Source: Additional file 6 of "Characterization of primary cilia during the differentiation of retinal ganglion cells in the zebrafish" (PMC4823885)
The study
The authors describe primary cilia in the developing zebrafish retina by live confocal and electron microscopy, and use morpholinos (MOs) against two cilia genes, elipsa and ift88, to test what cilia do in retinal development.

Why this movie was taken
It is the control for blastomere transplants between embryos. Donor embryos carry atoh7:gap-RFP and received 12 ng of standard control MO; their cells were moved at blastula stage into untreated atoh7:gap-GFP hosts. Both reporters are membrane-targeted and driven by the atoh7 promoter, active in retinal ganglion cell (RGC) progenitors and neuroblasts. Left panel: donor RFP (grey). Middle: host GFP (grey). Right: merge, RFP magenta, GFP green. Each image is a 3D projection of a confocal stack of the living, anaesthetised embryo's retina, filmed from around 30 h post-fertilisation. The clock (h:min) runs from 00:00 to 13:00; frames are probably 15 min apart (the methods say 10 or 15). No scale bar is visible in the frames supplied.

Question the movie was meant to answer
How do control-MO donor cells behave over time in an untreated host retina, and how do they compare with the host cells around them?

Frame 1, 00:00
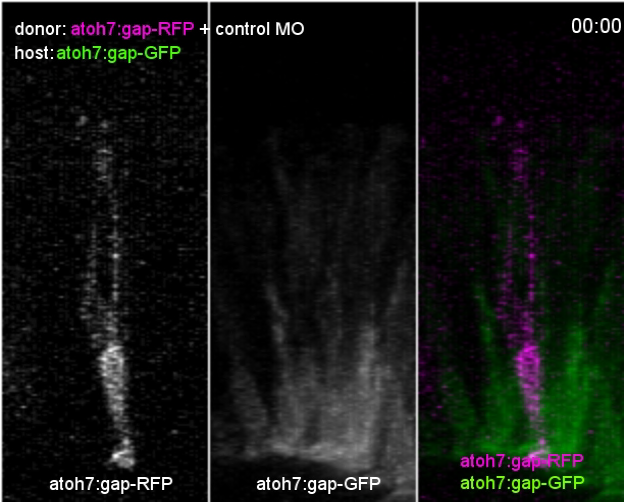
The retina at this stage is a pseudostratified neuroepithelium, where each cell spans from the apical surface, facing the pigment epithelium, to the basal surface, facing the lens. In earlier live imaging of zebrafish, atoh7-expressing progenitors divided apically, and daughters becoming RGCs moved their cell bodies basally while still holding an apical process. They later withdrew that process and grew an axon along the basal surface. RGC primary cilia ride at the tip of the apical process, but a membrane reporter shows cell shape, not cilia as such. Here control-MO donor cells set the baseline: do they migrate, polarise and settle in time with untreated neighbours, so that later defects can be blamed on elipsa or ift88 loss rather than on transplantation or injection?

The brightest donor cell already looks like a translocating or newly arrived RGC: its spindle-shaped body lies in the basal retina, a hair-thin process rises apically, and a swollen foot meets the basal surface. A fainter strand beside it probably belongs to a second donor cell, perhaps a sister. Host cells share this radial form, and their GFP is densest basally, so many have probably begun to build the ganglion cell layer. No axon is evident yet.

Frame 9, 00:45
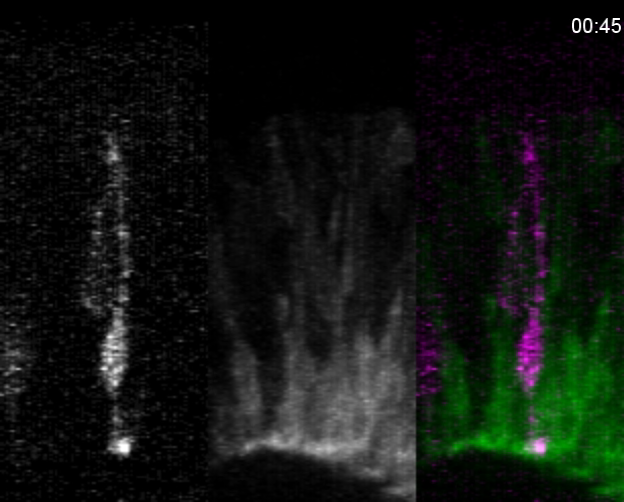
The donor cell has not settled in the ganglion cell layer. It stays attached at both ends while its body shifts between them. Its tapered soma has gathered into a spindle and moved apically by about a twentieth of the retina's depth, leaving a thin neck to a compact, brighter foot. The foot holds its place on the basal surface, so the soma is moving within an anchored cell. Whether this is cytoplasm redistributing or the start of a real apical movement cannot be told from so small a step. Its apical process persists and looks thicker and brighter, so "newly arrived" in my earlier note was premature.

The fainter donor strand now reads as a second cell with its own soma, lying more apically beside the first cell's process. Another donor cell shows at the edge of the field, in the basal retina. Among the host cells, one near the apical surface has a rounded outline by 00:30, possibly a progenitor rounding for mitosis, though no division is seen. Donor and host cells still share radial form, and no axon is evident.

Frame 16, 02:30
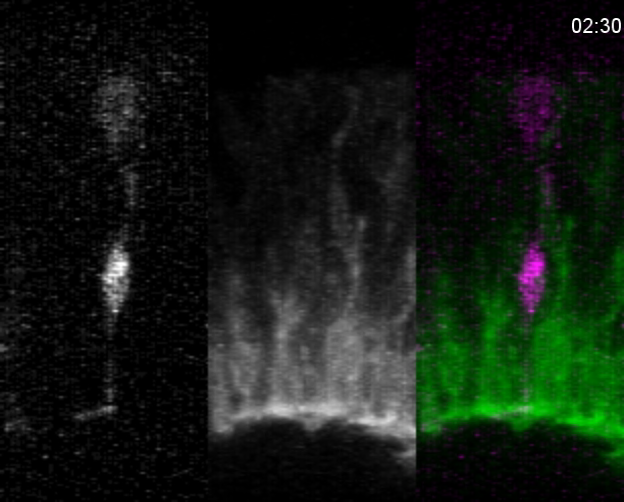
The two donor cells are both moving their bodies apically, but to different extents. The fainter cell's soma has climbed from mid-retina almost to the apical surface and is rounded there by 02:30. This fits a progenitor bringing its nucleus up for apical mitosis, though no division is visible and another fate is possible.

The brighter cell's soma moves away from its foot, mostly by 01:45, rising from about a quarter to nearly half of the retina's depth, then fluctuates there. The displacement is sustained, so its identity as an RGC is unsettled. It keeps a thin basal process, but by 02:30 its apical process can be followed only to a point below the rounded donor cell, whereas at 02:00 it ran up beside that cell. Apical withdrawal may be starting.

Its foot meanwhile spreads to both sides at 01:15, then becomes a thin, one-sided process along the basal surface. Zebrafish RGC axons emerge directly from the basal process where it meets laminin [PMC3087191], so this may be a nascent axon, but an exploring endfoot is equally plausible until it elongates steadily.

Host cells keep radial processes and densely packed basal bodies, so much of the host population sits deeper than these donor cells.

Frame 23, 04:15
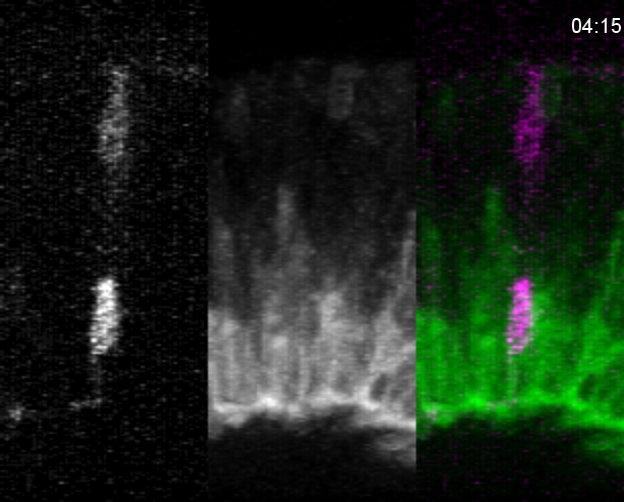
The two donor cells now part ways. The brighter cell withdraws its apical process and reverses its apical excursion. The process shortens step by step, its visible tip retreating toward the soma from 02:30 until almost nothing remains by 03:15, while the soma stays bright. That is better explained by retraction than by loss of detection. The soma drops basally in the same period, mainly between 02:45 and 03:00, then holds beside the host cells. Losing apical attachment is what a maturing RGC does as it starts its axon [PMC3087191]. Its basal process is short at 02:45-03:00. By 03:15-03:45 a faint line runs from it along the basal surface toward the field's edge, in the same direction as before. This favours a nascent axon, but the line is broken and its tip cannot be separated from donor signal at the edge.

The fainter cell rounds tightly at the apical surface at 02:45-03:00, then elongates basally. This strengthens the case for mitosis, but no separate daughters are resolved; they may overlap, or the cell may not have divided.

A host soma also climbs to the apical surface, and a second rounds there briefly at 04:00. Untreated cells thus show similar apical behaviour, suggesting that transplantation and control MO do not prevent it.

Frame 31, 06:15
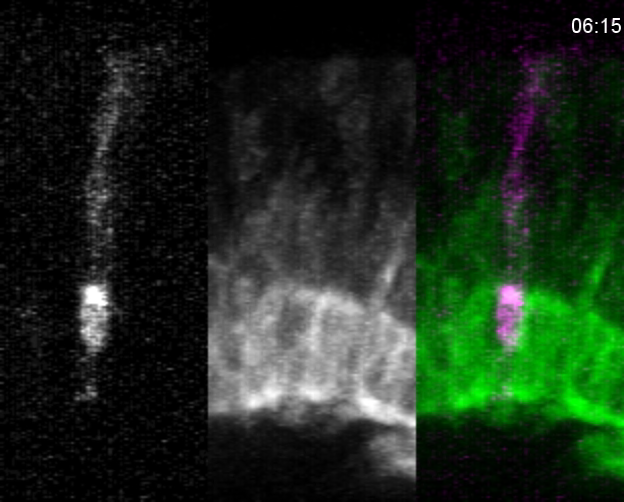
The brighter donor cell reaches furthest along the basal surface, then settles at the apical edge of the consolidating host layer. At 04:30-04:45 its sideways basal process is a thin, nearly continuous line from the foot to the field's edge, its longest extent. It dims by 05:00-05:15, leaving a short foot. A line this long, grown after the apical process was lost, makes an axon more likely than an exploring endfoot. The axon may then have thinned below detection or retracted, and part of the line could belong to the donor cell at the edge.

The soma rounds up by 05:00, becomes a teardrop, then lengthens basally by 06:15, level with the host border. Its bright apical cap is possibly Golgi membrane. Host GFP, still ragged with radial spikes at 04:15, becomes a brighter band of plumper cell outlines with a clearer apical border, fitting RGCs packing together and losing apical processes.

The fainter donor profile stretches basally in small steps while staying attached apically, as expected of a translocating RGC daughter, though its fate is unproven. Its lower end now meets the brighter cell, so any apical process there is ambiguous.

A second host profile appears beside the apical host cell at 04:30 and rounds sharply at 05:00, possibly in mitosis, then loses that outline. Two neighbouring profiles remain, without a resolved division.

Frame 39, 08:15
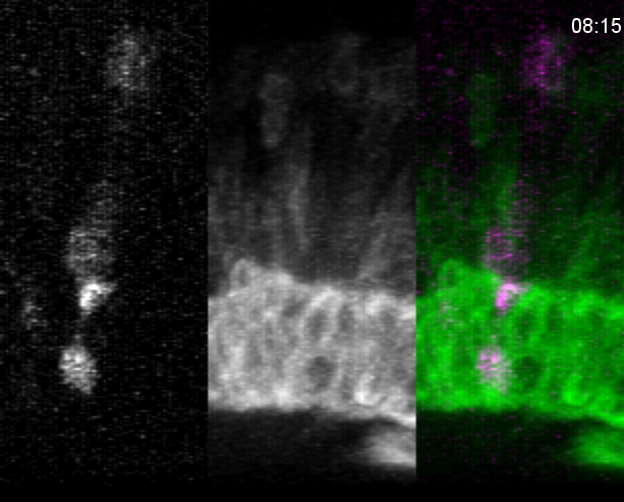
The brighter donor cell now enters the host ganglion cell layer, behaving like a maturing RGC. Its soma descends mainly between 06:30 and 07:00, then rounds up near the basal surface. The bright cap at its apical end does not follow. It stays at the layer's apical border, joined to the soma by a neck that thins from 07:15, and spreads sideways by 08:15. My Golgi reading of this cap now looks unlikely, because it stays behind as the soma leaves. The cell's long apical process had already gone from view hours earlier, so this is probably membrane of the apical pole drawn out into a nascent dendrite at the future inner plexiform layer, though a remnant being withdrawn is not excluded. No axon is visible.

The fainter donor profile separates into two bodies at 06:30-06:45. One stays near the apical surface; the other moves basally and rounds just above the layer. They are plausibly sisters from the suspected mitosis. The atoh7 lineage includes photoreceptors, amacrine and horizontal cells as well as RGCs [PMC2683830], but neither fate is proven.

The host layer stops brightening and its apical border evens out, while a few elongated cells remain apically, so donor cells occupy depths matching their neighbours'.

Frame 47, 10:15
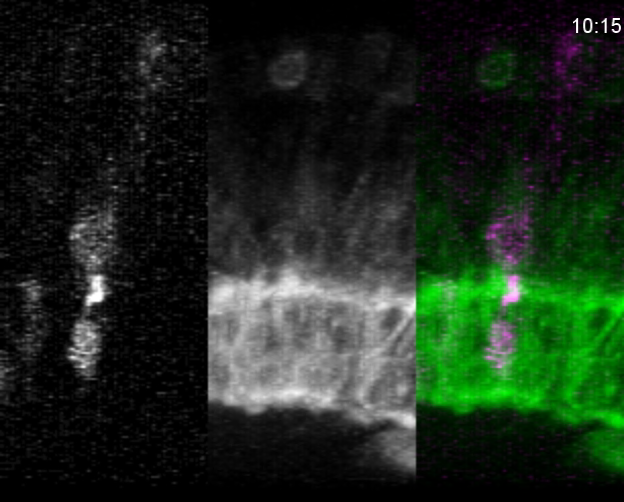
The ganglion cell layer is now differentiating beyond packing. Host GFP sharpens along its apical border from about 08:30, unsteadily at first, becoming a bright band above the dimmer somata by 10:15. This is probably the nascent inner plexiform layer, where RGC dendrites gather. The bright basal line has been there since the start, when endfeet made it, so it is weak evidence for accumulating axons.

The brighter donor cell fits this architecture. Its soma stays in the layer, drifting slightly away from the basal surface, while its neck still leads to the bright tuft. The tuft changes from broad to strand-like by 09:15-09:30, then compact again, but stays within the host band. That favours a remodelling dendrite over a withdrawn remnant, although some membrane may belong to the donor cell just above. A donor cell at the field's edge also gathers a spot of membrane at this depth, above a dim soma. The second cell holds at an amacrine-like depth, without entering the layer.

The donor cell near the apical surface dims between 09:30 and 10:15, too briefly to read as reporter shutdown. A host cell there shortens from a tapered form and rounds by 10:00-10:15, possibly entering mitosis; no division is seen.

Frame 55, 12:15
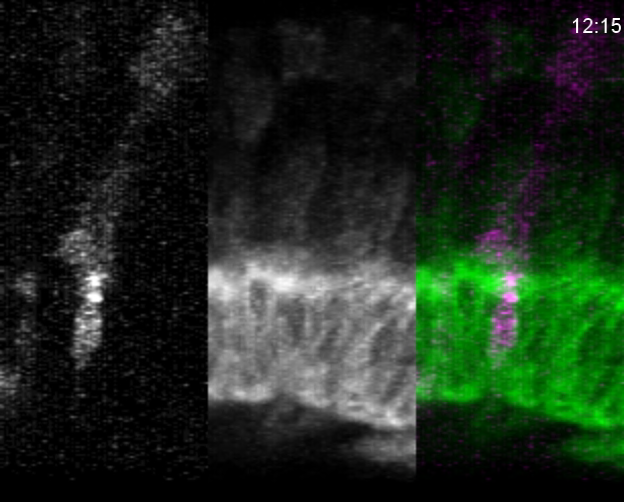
The donor cells keep remodelling after reaching their depths. In the ganglion cell layer, the presumed RGC holds its soma against the bright tuft: the neck between them persists until 11:30, then shortens by 12:00 as the soma shifts apically and its basal end tapers. The taper may lead into a fine axon, but none is resolved. The tuft changes shape yet stays in the host band, supporting a dendrite anchored at the nascent inner plexiform layer.

The donor cell just above loses its rounded form by 11:00 and becomes a lopsided body pressed against that band, as a differentiating amacrine cell might. The apical donor cell regains its signal. An oblique strand, already faint at 10:00, spans the gap between these two cells more clearly; it could be a process of either cell, or a third, overlapping cell.

The rounded apical host cell loses its ring by 10:30, shrinking to a small bright body without resolved daughters. Another host soma comes into view at the field's edge from 10:45 and rounds up in the apical retina by 11:30, showing that some untreated cells also remain outside the ganglion cell layer.

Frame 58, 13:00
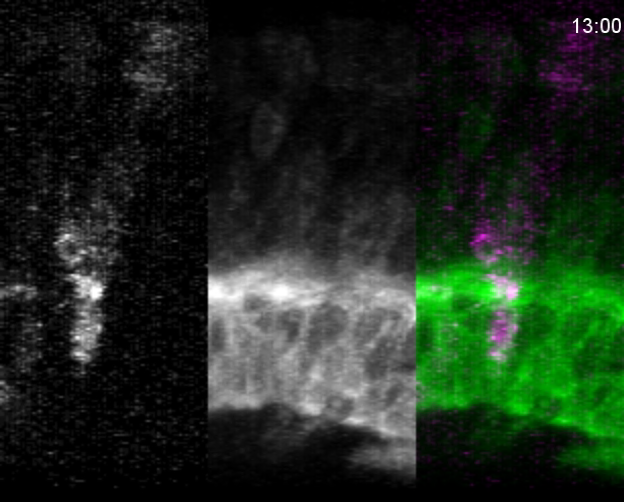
The presumed donor RGC again spreads its dendrite within the nascent inner plexiform layer while its soma stays in place. Its tuft runs radially at 12:15-12:30, then widens at 12:45 and reaches sideways along the host band by 13:00. It had also spread at 08:15-08:45 before narrowing, so this is remodelling and may not last. The donor cell at the field's edge has a similar layout, its spot of membrane becoming a thin lateral line above a dim soma. Two donor cells reaching into the same band strengthens the dendrite reading, though the arms are only just resolved.

Above the band, the amacrine-like donor cell shows a small ring-like outline beside a more diffuse body, so two cells may overlap there. The oblique strand comes and goes, leaving its owner unknown. An apical host cell changes from tapered to oval and shifts slightly basally, without visible division.

Overall, these few control-MO donor cells polarise, migrate and layer alongside their host neighbours, giving a baseline for the cilia knockdowns. The presumed RGC's only axon-like process was the basal line of 04:30-04:45, later lost from view. No donor division was directly resolved, so RGC and amacrine identities rest mainly on position and shape.

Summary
The retina builds its ganglion cell layer as atoh7-expressing cells move basally, often still attached at both surfaces, then lose polarised radial form and pack together. At 00:00 the brightest donor cell was a spindle with an apical process and a basal foot. Its soma rose from about a quarter to nearly half of the retina's depth by 02:15, then dropped basally at 02:45-03:00 as its apical process withdrew (02:30-03:15). A sideways basal process then lengthened to the field's edge by 04:30-04:45, probably an axon, and dimmed after 05:00. The soma entered the host layer at 06:30-07:00. A fainter donor cell rounded apically at 02:30-03:00, probably for mitosis, elongated basally, and was two bodies by 06:45, one apical and one just above the layer. Host cells consolidated into an even-edged layer by 06:15. From about 08:30 a host band sharpened at its apical border, probably the nascent inner plexiform layer. The presumed RGC kept a membrane tuft in that band, probably a remodelling dendrite, which spread sideways at 08:15-08:45 and again at 12:45-13:00.

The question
The movie answers this partly. Control-MO donor cells polarise, translocate and take up depths also occupied by untreated host cells. The brighter cell lags behind much of the host population at 02:30, when many host somata are already basal, but it reaches the layer's edge at 06:15 and lies within it from about 07:00. At 13:00 its tuft shares the host band. Apical rounding occurs in both donor (02:45-03:00) and host (05:00, 10:15) cells. A larger control-MO clone filmed in the same study shows a matching sequence: a basal donor cell withdraws its apical process while the cell above it rounds and then becomes two bodies. Thus neither transplantation nor control MO visibly blocks these steps. However, only a few donor cells are seen, dense host labelling hides single-cell timing, and cell fates and cilia are not reported. Equal speed or frequency is therefore not shown.

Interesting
1. The future ganglion-layer cell moved its soma apically, then basally as its apical process withdrew (00:45-03:15). Zebrafish RGCs are described as translocating quickly to the basal side, then wandering within the ganglion cell layer as they lose apical attachment and until axons grow [PMC5767219]. This excursion may be a large version of that wandering, or the cell may have been less committed. It never visibly rounded, so division is unlikely. The movement is certain; its meaning is not. Nuclear and centrosome markers, with faster imaging, could separate these possibilities.

2. The same cell sent a one-sided basal process along the basal surface, short at 02:45, longest at 04:30-04:45 and lost from view by 05:15. The order, apical withdrawal then basal growth, fits axon formation, but retraction or signal from a neighbouring donor cell is possible. Confidence in an axon is moderate. Sparse labelling with an axon marker, and altered laminin contact, would test it.

3. The tuft stayed at the layer's apical border while the soma moved basally (06:30-08:15), then remodelled. The long apical process had gone by 03:15, so the dendrite probably arose from the apical pole of the soma, drawn out as the soma descended, rather than from the intact apical process. Confidence is moderate, because an overlapping donor cell may contribute. Photoconverting the cap's membrane, or imaging dendrite and cilium markers in single cells, would show whether it persists.

